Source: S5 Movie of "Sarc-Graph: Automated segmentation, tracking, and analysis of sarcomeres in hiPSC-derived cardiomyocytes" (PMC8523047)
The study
The authors present open-source software that finds and follows z-discs and sarcomeres (the contractile units, about 2 µm long, between two z-discs) in movies of beating human stem cell-derived cardiomyocytes, and test it on synthetic and real movies.

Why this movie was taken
It is experimental example E5, a single cardiomyocyte on fibronectin-coated glass, electrically paced at 1 Hz and filmed at 30 frames per second. Z-discs are labelled with fluorescent actinin-2 (GFP or mApple; which one is not stated), shown in grey. Left: the cell with tracked sarcomeres as coloured marks (red most contracted, blue relaxed) and a white outline with crossing lines, a schematic of the average deformation of the tracked population. Top right: average principal stretches λ1 and λ2 (λ1 defined as the smaller; 1 means no change from the reference frame). Bottom right: normalized sarcomere length, mean in black. Red dots mark the current frame; x axes are frame number. No scale bar.

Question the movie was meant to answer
How do individual sarcomeres and the cell as a whole deform over time under pacing, and how coordinated are they?

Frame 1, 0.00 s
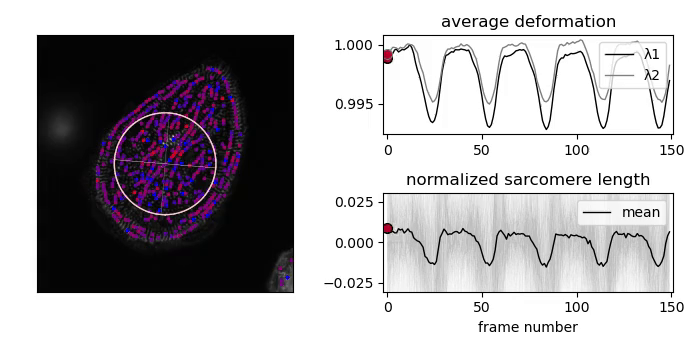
This is one human stem cell-derived cardiomyocyte, whose force comes from sarcomeres joined end to end into myofibrils. Actinin-2 crosslinks actin at the z-discs that bound each sarcomere. Its striations show myofibrils curving along the cell margin, while shorter, less orderly ones cross the interior, many slanting toward the tapered end. In cardiomyocytes generally, each pacing pulse depolarises the membrane, calcium enters and triggers release from the sarcoplasmic reticulum, and calcium binding to troponin lets myosin pull the z-discs together. Calcium removal then allows relengthening. Adhesion to stiff, fibronectin-coated glass probably resists this shortening. The experiment asks how uniformly sarcomeres respond, and how their varied orientations add up to cell deformation.

The cell is probably just finishing the relaxation of a beat that began before the recording. Mean sarcomere length is already high, near +0.009, but both principal stretches are about 0.999, still slightly short of the reference state. Individual sarcomeres, even neighbours, range from relatively contracted to relatively relaxed, and about one in seven is strongly relaxed. The plotted traces widen in the same way as later relaxations end, so sarcomeres that have yielded probably lie among others that still hold crossbridges. Lasting differences in resting length would hardly show here, because each sarcomere appears to be scored against its own average. Z-disc localisation error must also contribute, because average shortening in the plotted beats is only about 2%.

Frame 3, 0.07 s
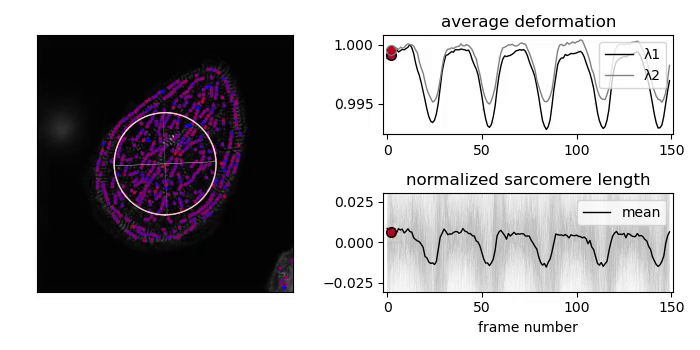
The cell settles into diastole, with no sign yet of the pacing-triggered contraction. Mean sarcomere length slips from about +0.009 to +0.0065, while both principal stretches rise by about 0.0004. These opposite changes fit the end of a relaxation: sarcomeres that had been pulled long fall back as their neighbours release, while the whole population finishes recoiling. The principal axes turn by several degrees, which means little while the two stretches are nearly equal.

The main change is that lengths even out. The spread falls by about a third, as many sarcomeres that read as strongly relaxed or contracted move to intermediate values. Resting tension and myofibril maturity cannot even out in 67 ms, whereas the last crossbridges can detach and elastic elements such as titin can rebalance lengths in that time. A small group near the cell centre still reads as contracted, probably because it releases last. Tracking error remains part of the scatter.

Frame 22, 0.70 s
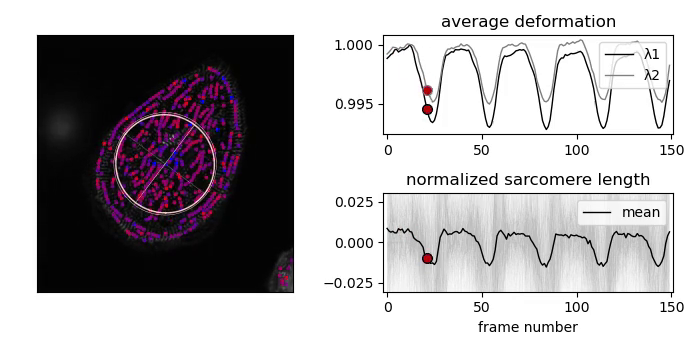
The cell leaves diastole and is now deep in its first systole. Sarcomeres stay on their resting plateau until about 0.45 s; then mean length falls to about −0.010 and the principal stretches to roughly 0.9945 and 0.996, with the trough still ahead. Calcium-activated crossbridges are probably recruited progressively. The principal axes settle once shortening begins, with the direction of greatest shortening near the taper and many interior myofibrils.

Shortening spreads widely but is uneven. A cluster near the cell centre contracts strongly at 0.47–0.53 s, while sarcomeres beside it, toward the nearer long margin, lengthen until about 0.57 s. The two then swap: by 0.63–0.67 s the central sarcomeres are relatively long, and those beside them start to shorten. Sarcomeres that gain force later are probably stretching the early ones, though tracking error could contribute. Sarcomeres have shortened by about 1.6%, yet the tracked population contracts only about 0.5%, so other segments probably stretch between anchored adhesions.

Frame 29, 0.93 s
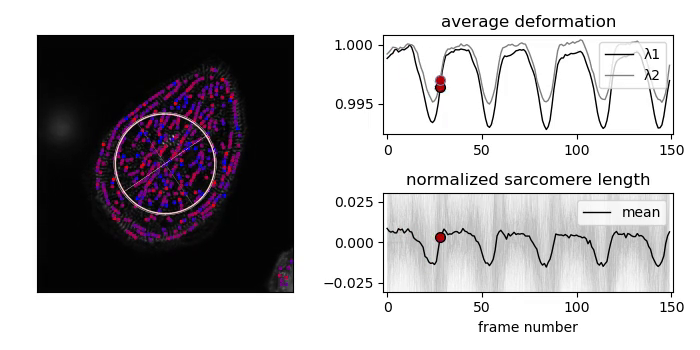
The cell completes its first systole and relaxes rapidly. Shortening slows and peaks at 0.80–0.83 s, when mean sarcomere length is about −0.014 and the principal stretches reach about 0.9935 and 0.995. After 0.87 s the sarcomeres relengthen abruptly, to about +0.003 by 0.93 s, much faster than they shortened. Calcium reuptake and crossbridge detachment probably permit this, with strained titin, adhesions and stretched segments pulling sarcomeres back.

Relengthening is uneven. Between the centre and the nearer long margin, an area strongly contracted at peak now holds many sarcomeres longer than their resting length, while contracted ones persist elsewhere. About one sarcomere in seven is this long, several times the resting share. In isolated myofibrils, fast relaxation starts when a few weaker sarcomeres suddenly give [PMC7932984]; that may happen here, though tracking noise remains.

These long sarcomeres help lift the mean: it has regained over four-fifths of its shortening, but the typical sarcomere, like the smaller stretch, only about half, and the larger stretch less. The axes turn as the two stretches converge, probably because directional contraction is fading.

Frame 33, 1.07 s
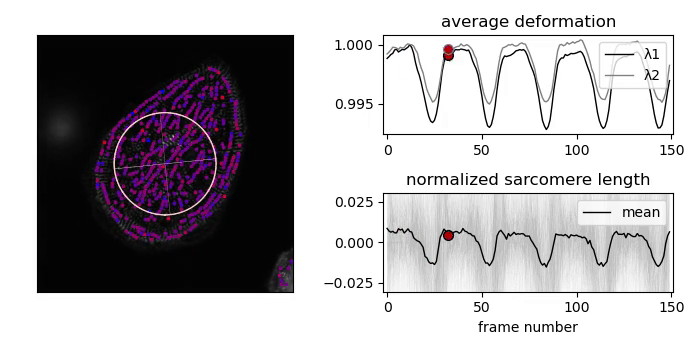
The cell finishes relaxing and returns to diastole. Mean sarcomere length briefly overshoots its resting plateau, to about +0.008 at 1.00 s, then settles to about +0.004. The principal stretches lag, levelling near 0.999 and 0.9995 only at 1.03–1.07 s. Overshoot and lag fit one process: some sarcomeres are pulled beyond their resting length while others are still short, and the whole population recoils fully only when the short ones release. In other human stem cell-derived cardiomyocytes, sarcomeres also pop beyond resting length, often at the end of a contraction [PMC13574337].

Sarcomeres become uniform later than their mean recovers. At 0.97–1.00 s, interior patches of strongly relaxed sarcomeres coexist with contracted ones near the centre, while most marginal myofibrils stay intermediate. By 1.07 s nearly all are intermediate. Such clustering, and the similar widening of spread around later relaxations in the plotted traces, strengthens the case for real uneven yielding over random tracking error. Weaker sarcomeres probably yield while neighbours still hold crossbridges; once those detach, titin and other elastic elements can rebalance lengths.

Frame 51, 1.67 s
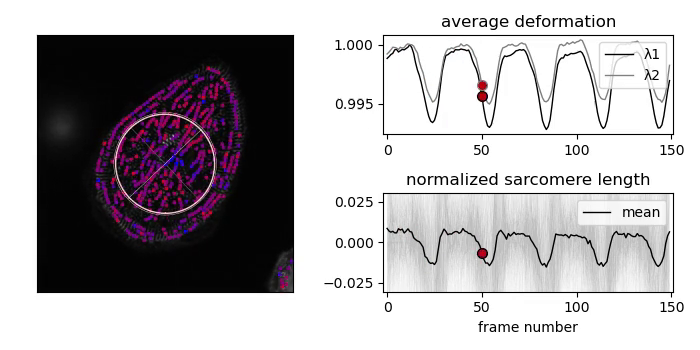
The cell rests, then begins its second systole. Mean sarcomere length stays near +0.005 to +0.007 until about 1.45 s, one second after the first onset, so excitation and contraction are following the 1 Hz pacing. It then falls to about −0.007 by 1.67 s, with the principal stretches near 0.9955 and 0.9965 and the trough still ahead. Both measures have covered about three-fifths of their excursion, without the clear lag seen during relaxation. The principal axes, which wandered at rest, again lie roughly along and across the taper.

The uneven central response repeats. Sarcomeres near the centre contract from 1.47 s, while those beside them, toward the nearer long margin, lengthen until about 1.57 s. The centre then gives way: it is relatively long by 1.60–1.67 s, as its neighbours and much of the interior and taper shorten. The same sequence at the same phase argues against random tracking error and supports a contest in which early sarcomeres are stretched by later, stronger ones, though a repeatable motion artefact remains possible. Marginal myofibrils shorten much less than interior ones, perhaps because adhesions restrain them.

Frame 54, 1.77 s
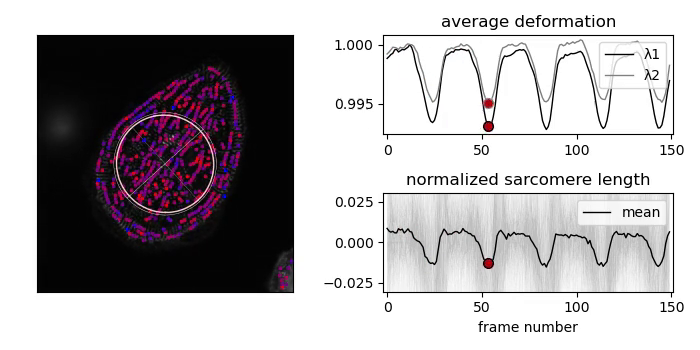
The cell drives its second systole almost to its peak, and shortening slows as it gets there. Mean sarcomere length falls from about −0.007 to −0.013 by 1.73 s and then barely changes, while the principal stretches keep dropping, to about 0.993 and 0.995. Crossbridge force is probably now nearly balanced by strained adhesions and passive elements. The gap between the two stretches roughly doubles while their axes hold steady, so contraction is becoming more directional, probably because the many interior myofibrils aligned with the taper dominate.

The relaxed central cluster shrinks from 1.70 s and has largely become intermediate by 1.77 s, while sarcomeres just beside it, toward the nearer long margin, become strongly contracted. The central sarcomeres are therefore probably overpowered only for a time, rather than weak throughout the beat. They may shorten again once their neighbours stop pulling further. Marginal myofibrils remain mostly intermediate, with scattered relaxed sarcomeres, consistent with adhesion restraint.

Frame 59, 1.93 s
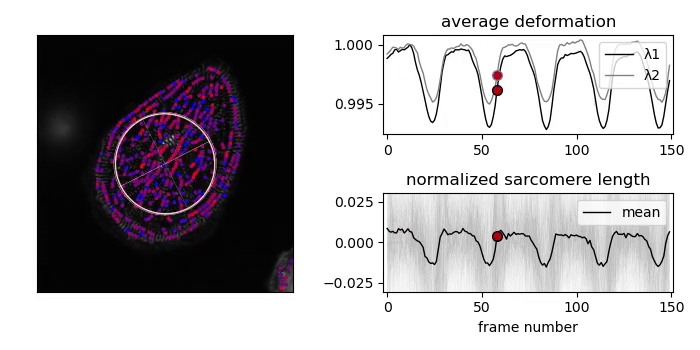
The cell passes peak systole and relaxes, repeating the first beat's pattern. Shortening peaks near 1.80 s, one second after the previous peak, with mean sarcomere length about −0.0145. Relengthening starts slowly, then accelerates sharply after 1.87 s to about +0.004, probably as falling calcium and the first crossbridge detachments let weaker sarcomeres yield. By 1.93 s mean length has recovered about nine-tenths of its excursion but both principal stretches only about half. The repeated lag supports internal redistribution of length before whole-population recoil, although smoothing remains possible.

The spread widens mainly in the last 33 ms. Strongly relaxed sarcomeres appear in the interior toward the taper, at the rounded end and beside the nearer long margin, where many were strongly contracted at peak. Sarcomeres along slanting central myofibrils are now among the most contracted. The centre, overpowered during shortening, may therefore run late, or be passively shortened as its neighbours lengthen. The principal axes turn as relaxation speeds up, probably reflecting this uneven yielding.

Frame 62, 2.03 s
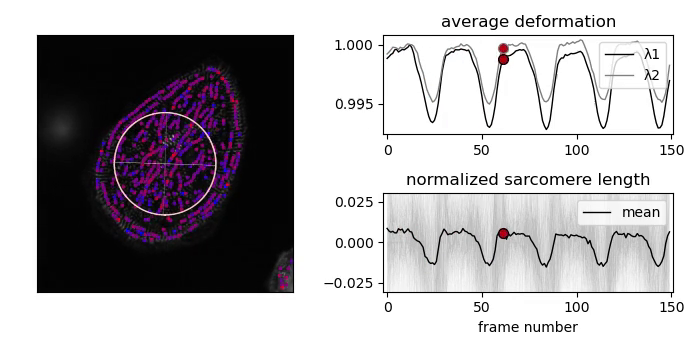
The cell completes its second relaxation, again restoring average sarcomere length before whole-population shape. Mean length is back on its plateau by 1.97 s (+0.006 to +0.0075), while the principal stretches recover more gradually, from about 0.996 and 0.9975 to 0.999 and 0.9997. Elastic recoil probably continues as the last attached crossbridges release.

Yielding moves through the interior. Strongly relaxed sarcomeres lie beside the centre and toward the rounded end at 1.97 s; by 2.00 s the rounded-end group is the most prominent. The slanting central myofibrils stay contracted through 1.97 s, then relax toward intermediate length. Their late release fits lingering crossbridges or passive shortening by yielding neighbours. By 2.03 s most sarcomeres are intermediate, as after the first beat, making random error alone less likely.

The axes keep turning away from the taper while the stretches still differ by about 0.001, so uneven regional recoil probably contributes to the turn, beyond fading directionality.

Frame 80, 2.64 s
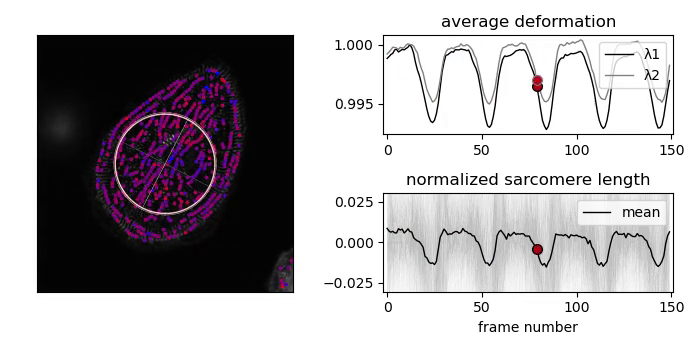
The cell finishes its diastolic recoil and begins its third systole. Mean sarcomere length stays near +0.005 until about 2.45 s, but the smaller stretch creeps from about 0.9988 to 0.9995 by 2.33 s. The second relaxation was therefore not quite complete at 2.03 s. Slow viscoelastic recovery of the cytoskeleton and adhesions is a likely cause, though tracking drift could contribute.

Shortening then starts, one second after the previous onset, and mean length reaches about −0.004 by 2.64 s. Both stretches fall by about 0.003, so early contraction is nearly equal along both axes, even though these again lie along and across the taper. Strong directionality probably waits until later shortening, as in the second beat.

The slanting central myofibrils contract first, from 2.47 to 2.54 s. By 2.64 s relaxed sarcomeres occupy the centre, while contracted ones spread around it. This third recurrence makes random error an unlikely explanation and fits early-activating sarcomeres being stretched as their neighbours develop force.

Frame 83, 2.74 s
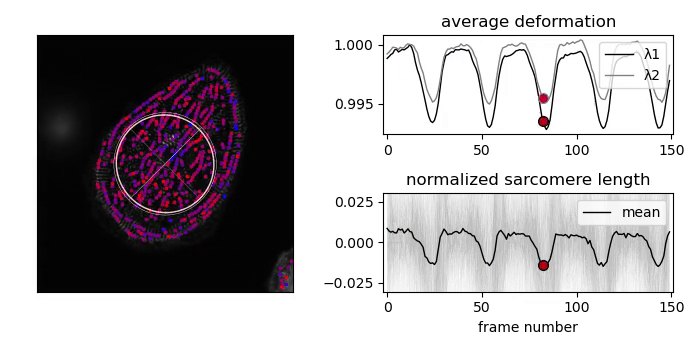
The cell drives its third systole almost to peak. Sarcomere shortening slows with each frame as mean length falls from about −0.004 to −0.014, yet the smaller stretch keeps dropping steadily to about 0.9935. As in the second beat, sarcomeres near force balance probably still take up slack in compliant segments, gathering the whole population further.

The gap between the two stretches roughly quadruples, to about 0.002, while the axes turn some 15–20° and then hold by 2.70 s. Strong directionality therefore does arrive late, probably as force builds in the many interior myofibrils along the taper.

The relaxed central region shrinks to a short slanting myofibril. Its neighbours toward the nearer long margin shorten by 2.70 s, and some beside the centre become strongly contracted, as do many toward the rounded end. This third repeat suggests that most overpowered sarcomeres later shorten, whereas a few central ones stay stretched near peak. Scattered relaxed sarcomeres along the margin near the taper may likewise be pulled against adhesions.

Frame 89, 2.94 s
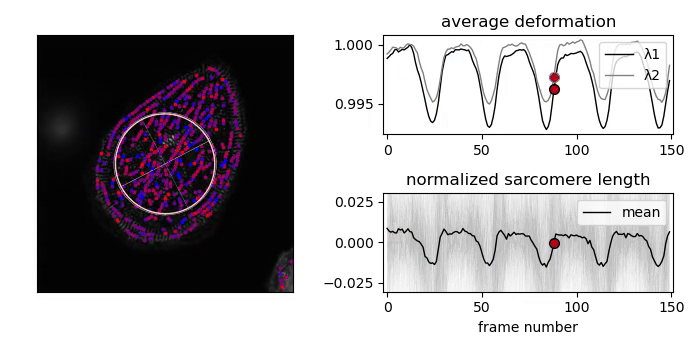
The cell completes its third systole and is midway through relaxation. Shortening peaks near 2.80 s, again one second after the previous peak, with mean sarcomere length about −0.0155 and the principal stretches near 0.993 and 0.995. Relengthening then accelerates, probably as falling calcium lets crossbridges detach faster than they form. By 2.94 s mean length has recovered about three-quarters of its excursion and both stretches about half. Length therefore still leads whole-population recoil, but less than at this phase of the second beat, so sudden yielding is less synchronous here.

A group between the centre and the nearer long margin stays strongly contracted through 2.90 s, while sarcomeres beside it already yield; by 2.94 s most of it has lengthened, and relaxed sarcomeres also appear toward the taper and rounded end. Meanwhile the slanting central myofibrils, stretched until 2.77 s and intermediate at peak, become more contracted as average length rises. That opposite movement fits passive shortening by yielding neighbours, though late activity remains possible. The axes turn mainly after 2.90 s, as regional yielding spreads and directionality fades.

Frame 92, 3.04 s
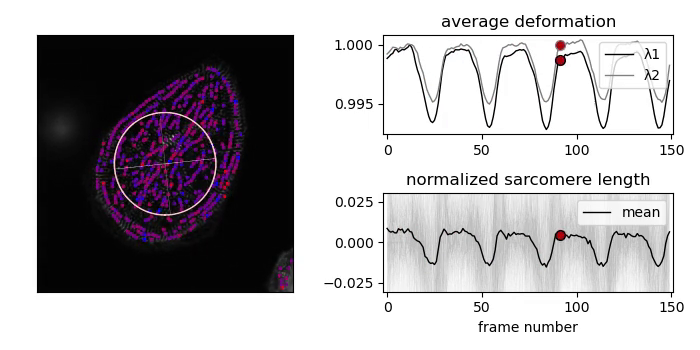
The cell finishes its third relaxation, with sarcomeres again relengthening before the tracked population recoils. Mean length reaches its plateau, about +0.005, by 2.97 s, while the principal stretches climb, slowing as they go, to about 0.9987 and 1.0000 at 3.04 s. Strained adhesions and passive elements probably complete this recoil.

Yielding again passes through the interior: relaxed sarcomeres are scattered there at 2.97 s, then cluster toward the nearer long margin and rounded end at 3.00 s, lasting longest at the rounded end. The slanting central myofibrils stay contracted, partly through 3.00 s, before becoming mostly intermediate, as after the second beat. A few sarcomeres in the margin near the rounded end remain short.

The axes turn about 20°, mostly by 2.97 s, then hold while a stretch gap of about 0.0013 persists. This suggests slightly uneven residual strain, perhaps from slow viscoelastic recovery, although tracking drift could contribute.

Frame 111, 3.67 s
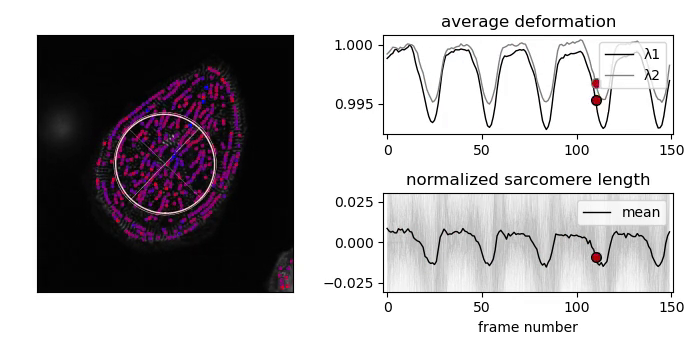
The cell rests, completes its slow diastolic recoil, then begins its fourth systole. From 3.04 to 3.34 s the smaller stretch creeps up to about 0.9993 and the larger to slightly above 1, while mean sarcomere length stays near +0.004. Recoil without sarcomere lengthening fits slow viscoelastic recovery in other segments, though drift could contribute. Sarcomeres are most uniform at 3.24–3.34 s, probably because few crossbridges are attached.

Shortening begins near 3.45 s, again about one second after the previous onset. By 3.57 s both stretches have fallen clearly but mean length only to about +0.001; by 3.67 s it drops steeply to about −0.009. The slow start coincides with mixed central behaviour: several sarcomeres there contract at 3.47 s, but many nearby are relaxed by 3.57 s, and a slanting strip remains so at 3.67 s while contraction spreads around it. This fourth recurrence strengthens the case for early activation followed by stretching from stronger neighbours, which would partly cancel early average shortening.

The axes turn toward the taper mainly between 3.47 and 3.57 s, then hold as the stretch gap begins to widen, again suggesting that directionality builds with force.

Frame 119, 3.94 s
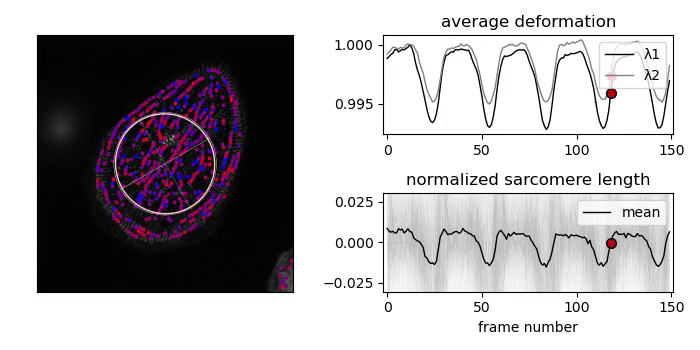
The cell completes its fourth systole and is midway through relaxation. Mean sarcomere length drops to about −0.013 by 3.70 s, then barely changes until its peak shortening near 3.80 s (about −0.0145), one second after the last. Meanwhile the smaller stretch falls from about 0.9943 to 0.9929, so sarcomeres near force balance probably still gather compliant segments. Relengthening is rapid after 3.84 s: by 3.94 s mean length has recovered about seven-tenths of its excursion but both stretches less than half, repeating the lag in whole-population recoil.

The stretched central strip shrinks to a few sarcomeres by 3.77 s. Its neighbours toward the nearer long margin contract strongly and mostly hold through 3.90 s; by 3.94 s relaxed sarcomeres appear among them, toward the taper and in a small rounded-end cluster. Several slanting central myofibrils remain fairly contracted. This fourth recurrence supports a stable regional pattern of force and yielding, probably set by myofibril architecture and adhesions. The axes turn after 3.84 s as yielding spreads.

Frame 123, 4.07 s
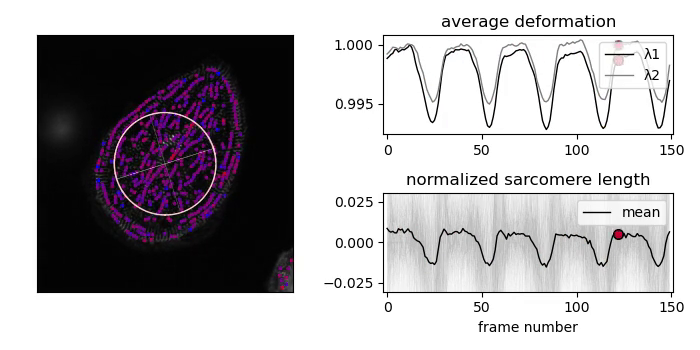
The cell completes its fourth relaxation, and average sarcomere length again recovers before the whole population. Mean length regains over nine-tenths of its shortening by 3.97 s, when the smaller stretch has recovered only about seven-tenths. Both then level off, near +0.005 and 0.999. Strained adhesions and passive elements probably finish the recoil.

Strongly relaxed sarcomeres cluster toward the rounded end and the nearer long margin at 3.97–4.00 s, while slanting central myofibrils stay short. By 4.04 s most sarcomeres are intermediate, and only a short central stretch remains contracted at 4.07 s, as expected if its crossbridges linger or yielding neighbours had compressed it. The axes turn about 20° by 4.00 s, then partly back, probably because regional recoil is uneven.

The map of long and short sarcomeres resembles the one at 0.00–0.07 s, at the same pacing phase, and there too the scattered lengths evened out, a central contracted group remained and the stretches rose. This strengthens the case that the recording opened in the tail of an earlier beat.

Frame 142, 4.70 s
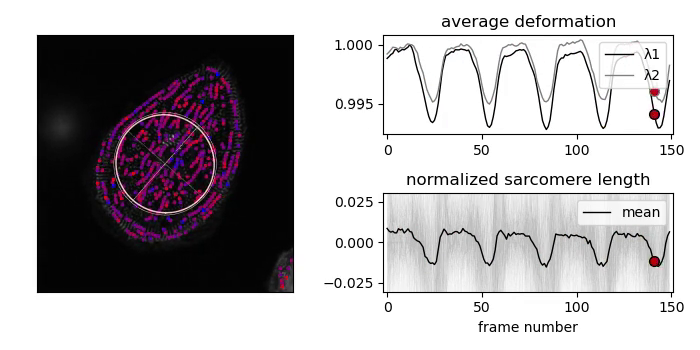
The cell finishes its slow recoil, rests, then enters its fifth systole. Mean sarcomere length stays near +0.005 through 4.40 s while the smaller stretch creeps from 0.9987 to about 0.9994, the same late recovery as after earlier beats. Shortening has begun by 4.50 s, then steepens: mean length falls from about −0.002 at 4.60 s to −0.012, as calcium-activated crossbridges probably accumulate.

The slanting central myofibrils contract first, from 4.47 s, and by 4.60 s relaxed sarcomeres occupy this region and extend toward the nearer long margin. At 4.70 s only a short central strip stays relaxed amid widespread contraction. A fifth repeat points to stable differences in activation timing and strength, probably with stronger neighbours stretching the centre.

The axes reach the taper direction by 4.50–4.54 s, but the stretch gap widens later, to about 0.002. In the neighbouring cell at the field edge, the few tracked sarcomeres are shorter on average at 4.60–4.70 s than during the rest before. Single frames there are too noisy to read, but the change is consistent with shared pacing.

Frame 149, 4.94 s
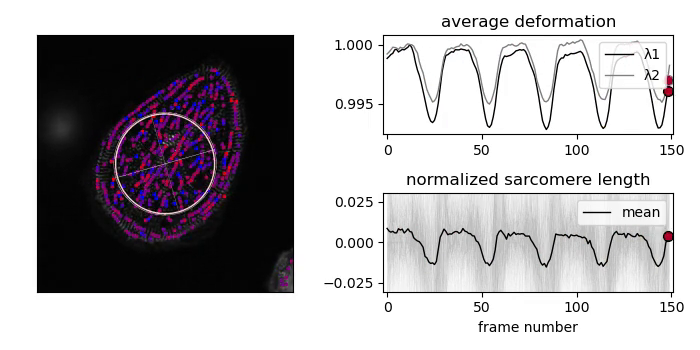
The cell peaks in its fifth systole at 4.77–4.80 s, about one second after the fourth, then relaxes as crossbridges probably detach faster than they form. Mean sarcomere length rises from about −0.0145 to +0.0035, nine-tenths recovered, while the stretches regain only about half and one-third of their fall.

Recoil begins directionally: by 4.87 s the smaller stretch has risen by 0.001 while the larger has barely moved. Myofibrils along the taper probably unload first, erasing much of the late directionality, and the axes then turn about 30°.

The stretched central strip has become mostly intermediate by 4.77 s, while neighbours toward the nearer long margin shorten strongly. By 4.94 s relaxed sarcomeres spread there, toward the taper and at the rounded end, as slanting central myofibrils remain contracted.

Across five beats, pacing synchronises the cell's average contraction, while individual sarcomeres follow a repeatable regional sequence of shortening and yielding, probably set by local strength, activation and adhesion.

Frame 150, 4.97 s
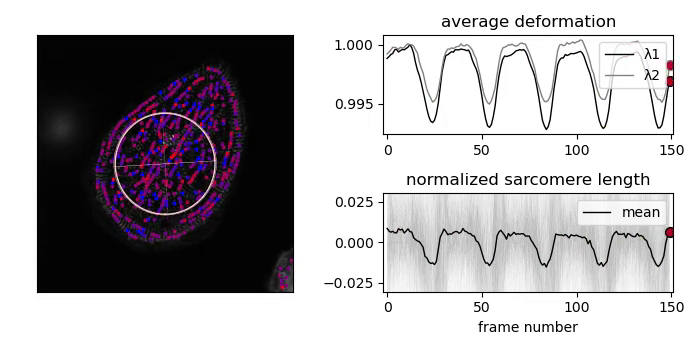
The cell ends the recording in late relaxation of its fifth beat, with sarcomere length recovered but whole-population recoil unfinished. Mean length rises from about +0.0035 to +0.006, back on its plateau, while the principal stretches reach only about 0.997 and 0.998, roughly three-fifths and two-thirds recovered. Strained adhesions and passive elements probably still have to restore the rest, as after earlier beats.

Relaxed sarcomeres remain scattered through the interior, between the centre and nearer long margin and toward the rounded end, while several near the taper tip have become intermediate. A short slanting myofibril at the centre becomes more strongly contracted as average length rises, which again fits compression by yielding neighbours, although lingering crossbridges could also hold it short.

The axes turn another 10–15° and the stretch gap widens again, to about 0.0014, probably through uneven regional recoil. The movie stops before this beat's recoil can be followed to completion.

